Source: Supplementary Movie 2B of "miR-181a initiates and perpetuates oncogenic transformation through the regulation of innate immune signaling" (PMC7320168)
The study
The authors use human fallopian tube secretory epithelial cells, immortalized with hTERT, TP53 knockdown and mutant CDK4, and stably express miR-181a, miR-181a plus its antagomiR, or a scrambled control, then compare growth, nuclei, division and DNA damage.

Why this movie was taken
It belongs to the live imaging of nuclear envelope integrity. This file is the scrambled-control line (FT237 pscram-miR). Green is the SV40-GFP reporter (CellLight Nucleus-GFP, delivered by BacMam), used to follow nuclear shape and GFP brightness in nucleus and cytoplasm. It is a single-panel merge of GFP with a grey image of the cell, probably transmitted light (not stated). Widefield Leica DMI6000; one image every 2 min. The printed clock, read as h:min:s, runs from 0 to about 18 min over 10 frames. This is a short excerpt of recordings lasting 48 h. No scale bar is given.

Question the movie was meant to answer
How is the GFP reporter distributed between nucleus and cytoplasm over time in a control cell, and does that distribution change?

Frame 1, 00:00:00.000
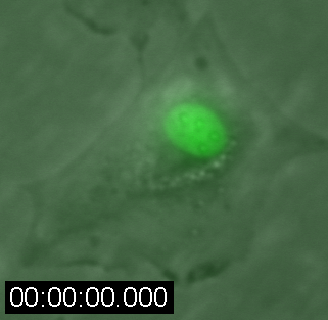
A fallopian tube secretory cell, spread flat among its neighbours, is keeping its nuclear GFP reporter inside an apparently intact nuclear envelope. The reporter is GFP carrying the SV40 nuclear localisation signal. From other work, importins recognise this signal and carry the protein through nuclear pores, and the Ran gradient releases it inside. Continual import outpaces slow leakage, so steep nuclear enrichment reports both working transport and a sealed envelope. If the envelope tears, GFP spills into the cytoplasm within minutes; after ESCRT-III and other factors reseal the hole, import gradually reloads the nucleus. This scrambled-control cell sets the baseline against which miR-181a cells can be judged.

At this moment the nucleus is a smooth oval with no visible bleb or herniation, as expected of an interphase cell. GFP fills it almost evenly. A faint cytoplasmic pool, only about 2 to 3% of the nuclear signal, fills the tail and broad lamella of the same cell; it follows the cell's shape, so it is more than widefield blur, and it fits a small fraction awaiting import or leaking out. The four ring-like spots over the nucleus belong to the grey image and leave no gap in the GFP; they are probably nucleoli or other dense bodies. Granules line the cytoplasm along one side of the nucleus, probably lysosomes, lipid droplets or other vesicles. No surrounding cell shows a comparable nuclear signal, probably because BacMam delivered the reporter to only some cells. One frame cannot exclude an earlier, already repaired rupture.

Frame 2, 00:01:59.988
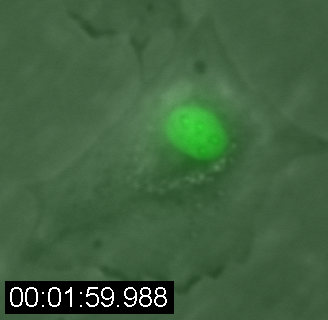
The cell holds its GFP reporter in the nucleus while its periphery keeps remodelling. The nucleus stays a smooth oval and the cytoplasm gains no GFP, so the envelope shows no sign of rupture over these two minutes. The field drifts slightly, but the nucleus and the granules beside it move a little further than the surrounding substrate, toward the broad margin, and the nuclear outline and internal spots turn together by about 2°. Both are near the limit of detection, but they suggest that the nucleus is already being moved by its cytoskeleton.

The fastest change is at the broad margin beyond the granules, where one short stretch of dark fold has faded and new jagged folds lie further along the edge and further out. This lamella contains the faint cytoplasmic reporter, so it belongs to this cell. The folds are probably membrane ruffles on an advancing edge, built by branched actin assembly and folding back as they lose adhesion. The granules keep their overall arc but change individual spacing and brightness, consistent with short-range vesicle movement along microtubules or small focus changes. Whatever forces this edge activity generates, they do not visibly deform the nucleus.

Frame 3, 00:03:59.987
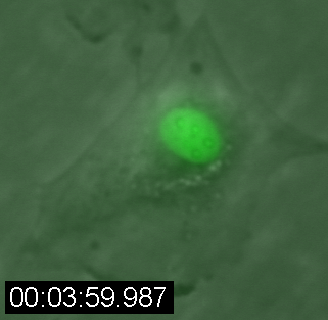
The envelope still holds the reporter after another two minutes: the nucleus remains a smooth oval without a bleb and the cytoplasm gains no GFP. This argues against a rupture large enough to spill reporter, even a brief one, because from other work repair takes around 10 to 15 min [PMC13761373]; a very small leak could still escape notice.

The cell borders are the fastest-changing part. The broad margin advances by about a tenth of the nuclear length, with dark folds riding on its edge, as expected when branched actin assembly pushes a lamella forward and some of the new membrane folds back. On the opposite flank, the corner of the border beside the tail begins to collapse inward, so one side protrudes while the other retracts. Near the tapered end, a forked fold has become a rounded knob on its thin stalk; it lies at the edge of a sheet that carries no reporter, probably a neighbour's lamella advancing toward this cell.

The nucleus and granules again move slightly toward the advancing margin beyond the field's drift, and the nucleus turns by another 2 to 3°. Cytoskeletal forces acting through LINC complexes could produce both, with no visible strain on the envelope.

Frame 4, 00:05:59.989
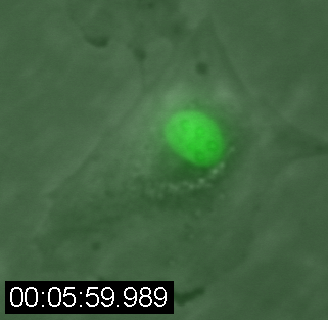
The control cell still confines the reporter to its nucleus: the cytoplasm gains no GFP and no bleb appears, so six minutes in there is still no sign of rupture. The nucleus keeps its length and width but its long axis is steeper and its internal spots have turned the same way, by a few degrees, so this is probably a small rotation. The spots are not less sharp than before, which argues against focus as the cause.

Much of the sideways shift shared by nucleus, granules and border is field drift, because neighbouring cells make it too; the dark spot beyond the granules is the exception and probably travels through the cytoplasm as a vesicle. Beyond the drift, the nucleus and granules again advance slightly toward the broad margin. The opposite border draws inward, most strongly near the tail, as actomyosin retraction could produce. The nucleus therefore seems to follow the cell body from the retracting flank toward the advancing one, keeping pace with the granules beside it.

Membrane folds continue to turn over: one arm of the curved fold near the tapered end fades, while the compact patch at the broad margin lengthens and moves outward, consistent with ruffling.

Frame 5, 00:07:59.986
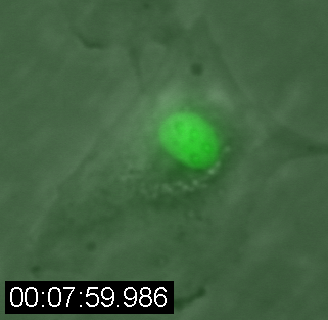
The cell still retains its reporter in the nucleus at eight minutes: cytoplasmic GFP does not rise and the envelope forms no bleb, so import and the barrier appear intact. The nucleus makes no clear further turn, but it keeps the orientation it has reached, with outline and internal spots still turned relative to the start. A passing focus change would have reversed, so a real rotation fits better.

The field drifts sideways and carries everything with it. In the direction of the broad margin, however, the nucleus advances by about 3% of its length while the surroundings do not move, and the granules move the same way by less. The long border on the opposite flank pulls in again, fastest near its corner by the tail, probably through actomyosin contraction, while the broad margin pushes further out. The cell is thus gaining area on one side and losing it on the other, as a cell migrating toward its broad margin would.

The knob near the tapered end has flattened into an elongated fold, and the nearby curved fold has thinned and lengthened, fitting continued ruffle turnover without visible nuclear strain.

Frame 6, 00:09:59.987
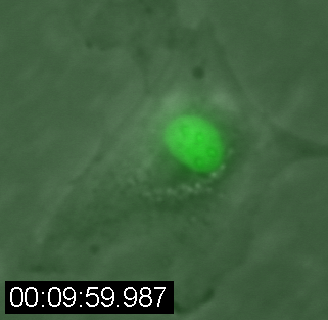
The cell still keeps the reporter in its nucleus at ten minutes. The cytoplasm gains no GFP and the outline stays a smooth oval without a bleb, so import and the envelope barrier appear undisturbed. The outline and internal spots turn a little further together, by roughly 1 to 3°.

The nucleus and its granules move nearly equally toward the broad margin, beyond the drift of the field, so the nucleus shows no separate slide past the cytoplasm around it. The long border on the opposite flank moves the same way, and its corner pulls in again, which strengthens the case for retraction. Actomyosin contraction there could be pushing or pulling the nucleus through cytoplasmic flow or LINC complexes, but the movement is too small to establish the link.

Near the tapered end, the elongated fold has nearly vanished and the curved fold beside it is reduced to a small spot. The broad-margin patch has thinned into a hooked arc and lies further out, so ruffles are being dismantled and reshaped while the lamella keeps advancing.

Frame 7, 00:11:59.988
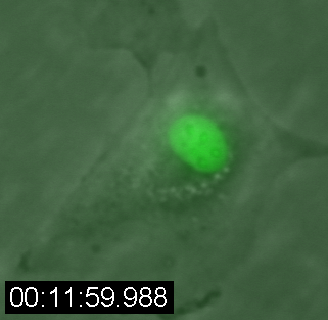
The cell still holds its reporter in the nucleus at twelve minutes: the cytoplasm gains no GFP and the oval envelope has no bleb, so neither transport nor the barrier shows a fault. The outline and internal spots turn together by another 1 to 3°, consistent with a slow rotation of the whole nucleus.

The nucleus again shifts slightly toward the granule-lined side beyond the field's drift, and the granules beside it move about as far. That favours the nucleus and nearby cytoplasm moving together over the nucleus sliding independently. The long border on the opposite flank also moves inward beyond the drift, and its former corner has straightened, as a retracting edge under actomyosin tension would.

At the broad margin the hooked arc has become a longer, jagged ridge, and the flat fold at the tip of the tail has gathered into a thicker one, so ruffles are probably being rebuilt by new actin assembly. Near the tapered end the spot left by the curved fold has gone, but a dark triangular fold has rebuilt on the thin stalk at the edge of the neighbour's sheet, so ruffling has resumed there too.

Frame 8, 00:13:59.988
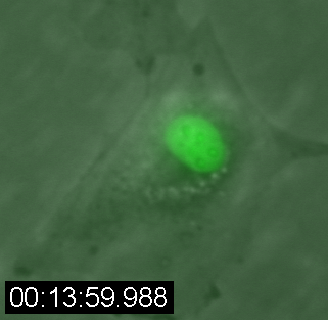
The control cell still keeps its reporter in the nucleus at fourteen minutes: the cytoplasm shows no clear gain in GFP and the oval outline forms no bleb. Steady enrichment fits import continuing to offset leakage behind a sealed envelope. The nucleus does not turn further in this interval and may swing back by 1 to 3°, so its rotation is not uniform.

Most of the visible motion is field drift. Against that drift, the nucleus makes another small step toward the broad margin, and the long border on the far flank continues to draw inward, by about 3% of the nuclear length. Retraction has slowed near the tail, where the corner has already been absorbed, but it goes on along the rest of the border.

The margins change most. Near the tapered end, the triangular fold has contracted into a compact fork and the edge of the neighbour's sheet has moved slightly closer. At the broad margin, the jagged ridge has broken up, leaving a small patch and part of a dark rim further out, and the fold at the tail has flattened. The rebuilt ruffles have therefore probably folded back within two minutes, a rapid actin turnover that leaves the nucleus undisturbed.

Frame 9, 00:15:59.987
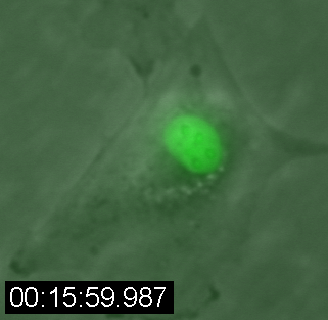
The envelope still holds the reporter at sixteen minutes: GFP stays concentrated in a smooth oval nucleus without a bleb, and the cytoplasm does not brighten. The nucleus turns again, by about 3 to 5°, with outline, internal spots and GFP texture agreeing, so the rotation resumes after its pause.

The sideways shift of nucleus, granules and border is mostly field drift, since neighbouring cells make the same shift. The two dark bodies beyond the granules that stay in place on screen have therefore moved relative to the substrate, probably as vesicles within the lamella. Beyond the drift, the nucleus and granules still edge toward the broad margin by about 2% of the nuclear length, and the far border still draws inward by a similar small amount. Actomyosin contraction at that flank, drawing nucleus and surrounding cytoplasm along, is a plausible cause, though myosin is not imaged. The granules change spacing only slightly, probably through short-range transport.

Folds are rebuilding: the forked one near the tapered end has become a broader triangle on a thin stalk as the neighbour's edge advances, and the small patch at the broad margin has curled into a hook, fitting renewed ruffling. None of this visibly strains the nucleus.

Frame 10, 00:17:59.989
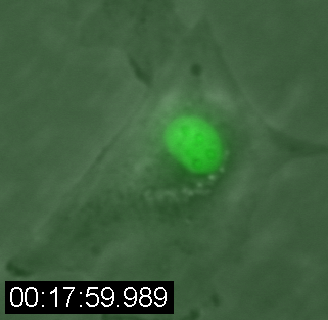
The control cell ends the excerpt as it began, with its reporter held in a smooth, bleb-free oval nucleus and no gain of GFP in the cytoplasm. Over 18 minutes, import has probably kept pace with leakage behind a sealed envelope. This gives a stable short-term baseline for this cell, but it cannot show how often control nuclei rupture over 48 hours.

The nucleus has largely paused: it and most granules barely move and it makes no further turn. The far border still creeps inward by about 2% of the nuclear length, so retraction has slowed rather than stopped. A faint granule at the flank end of the arc stands out more clearly; one sat in that position at the start, so it has probably come back into focus rather than newly arrived.

The folds keep turning over. Near the tapered end, the triangular fold has collapsed into a slim streak whose tip now touches this cell's border. The broad-margin hook has faded to a small patch while a dark rim persists further out, and the fold at the tail has lengthened. Ruffles are probably folding back and their actin disassembling in one place while others persist. The nucleus shows no matching deformation.

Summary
This control cell keeps its SV40-GFP in the nucleus throughout. From other work, importins carry NLS-tagged GFP through nuclear pores and RanGTP releases it inside; a sealed envelope limits leakage, and rupture would spill it into the cytoplasm. From 0 to 18 min the nucleus stays a bleb-free oval of constant size and the cytoplasm gains no visible GFP. Mean nuclear GFP drifts up by about 5%, part of which may be sharper focus, so transport and barrier both appear to hold.

The rest of the cell is active and behaves as if migrating toward its broad margin. That margin advances by about half a nuclear length, carrying dark folds, probably actin ruffles, that rearrange every 2 min. The opposite border retracts by about a quarter of a nuclear length, and more at its corner near the tail. Retraction is fastest from 2 to 10 min and then slows without stopping. Nucleus and perinuclear granules move together toward the advancing margin, by about a sixth of a nuclear length beyond the field drift. The nucleus also rotates by about 11 to 16°, in small steps from the first interval, with a pause or slight reversal at 14 min. Near the tapered end, the edge of a neighbour's sheet without reporter approaches this cell. Its fold is a knob by 4 min, nearly gone by 10, a triangle again at 12 and a slim streak by 18.

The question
The reporter is strongly nuclear, with a faint, cell-shaped cytoplasmic pool at about 2 to 3% of the nuclear signal and no visible redistribution over 18 min. All ten frames show this directly. The movie answers clearly for this one cell and this window. It answers only partly for control cells in general, because one cell cannot give a rupture frequency over 48 h. A large breach hidden between frames is unlikely: in the same paper's miR-181a recording, nuclear GFP falls by more than half within one frame and needs about twenty to return, and other work puts repair at roughly 10 to 15 min [PMC13761373]. Small leaks could still be missed. Out-of-focus light adds to the rim around the nucleus, so exact nuclear-to-cytoplasmic ratios would need optical sectioning.

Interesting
1. The nucleus rotates as a body, since its outline, its internal spots and its GFP texture turn together without a change in size. Microtubule motors or actin acting through LINC complexes could drive this. Confidence is high for the rotation and low for the cause. Tracking the spots in z-stacks, with and without dominant-negative KASH or nocodazole, would test it.

2. The front advances, the opposite flank retracts and the nucleus follows, all without breaching the envelope. In wounded fibroblast layers, retrograde actin flow instead moves the nucleus away from the leading edge [PMC8043254], so rear contraction may dominate here. Confidence is high for the movements and low for the cause. Imaging myosin II and LifeAct while inhibiting ROCK or applying blebbistatin would test whether they are coupled.

3. The granules form a persistent arc on the front-facing side of the nucleus, which might mark a lysosome cluster near the centrosome and Golgi. Confidence is high for the arc and low for its identity. LysoTracker, a lipid dye, and centrosome and Golgi markers would identify it.

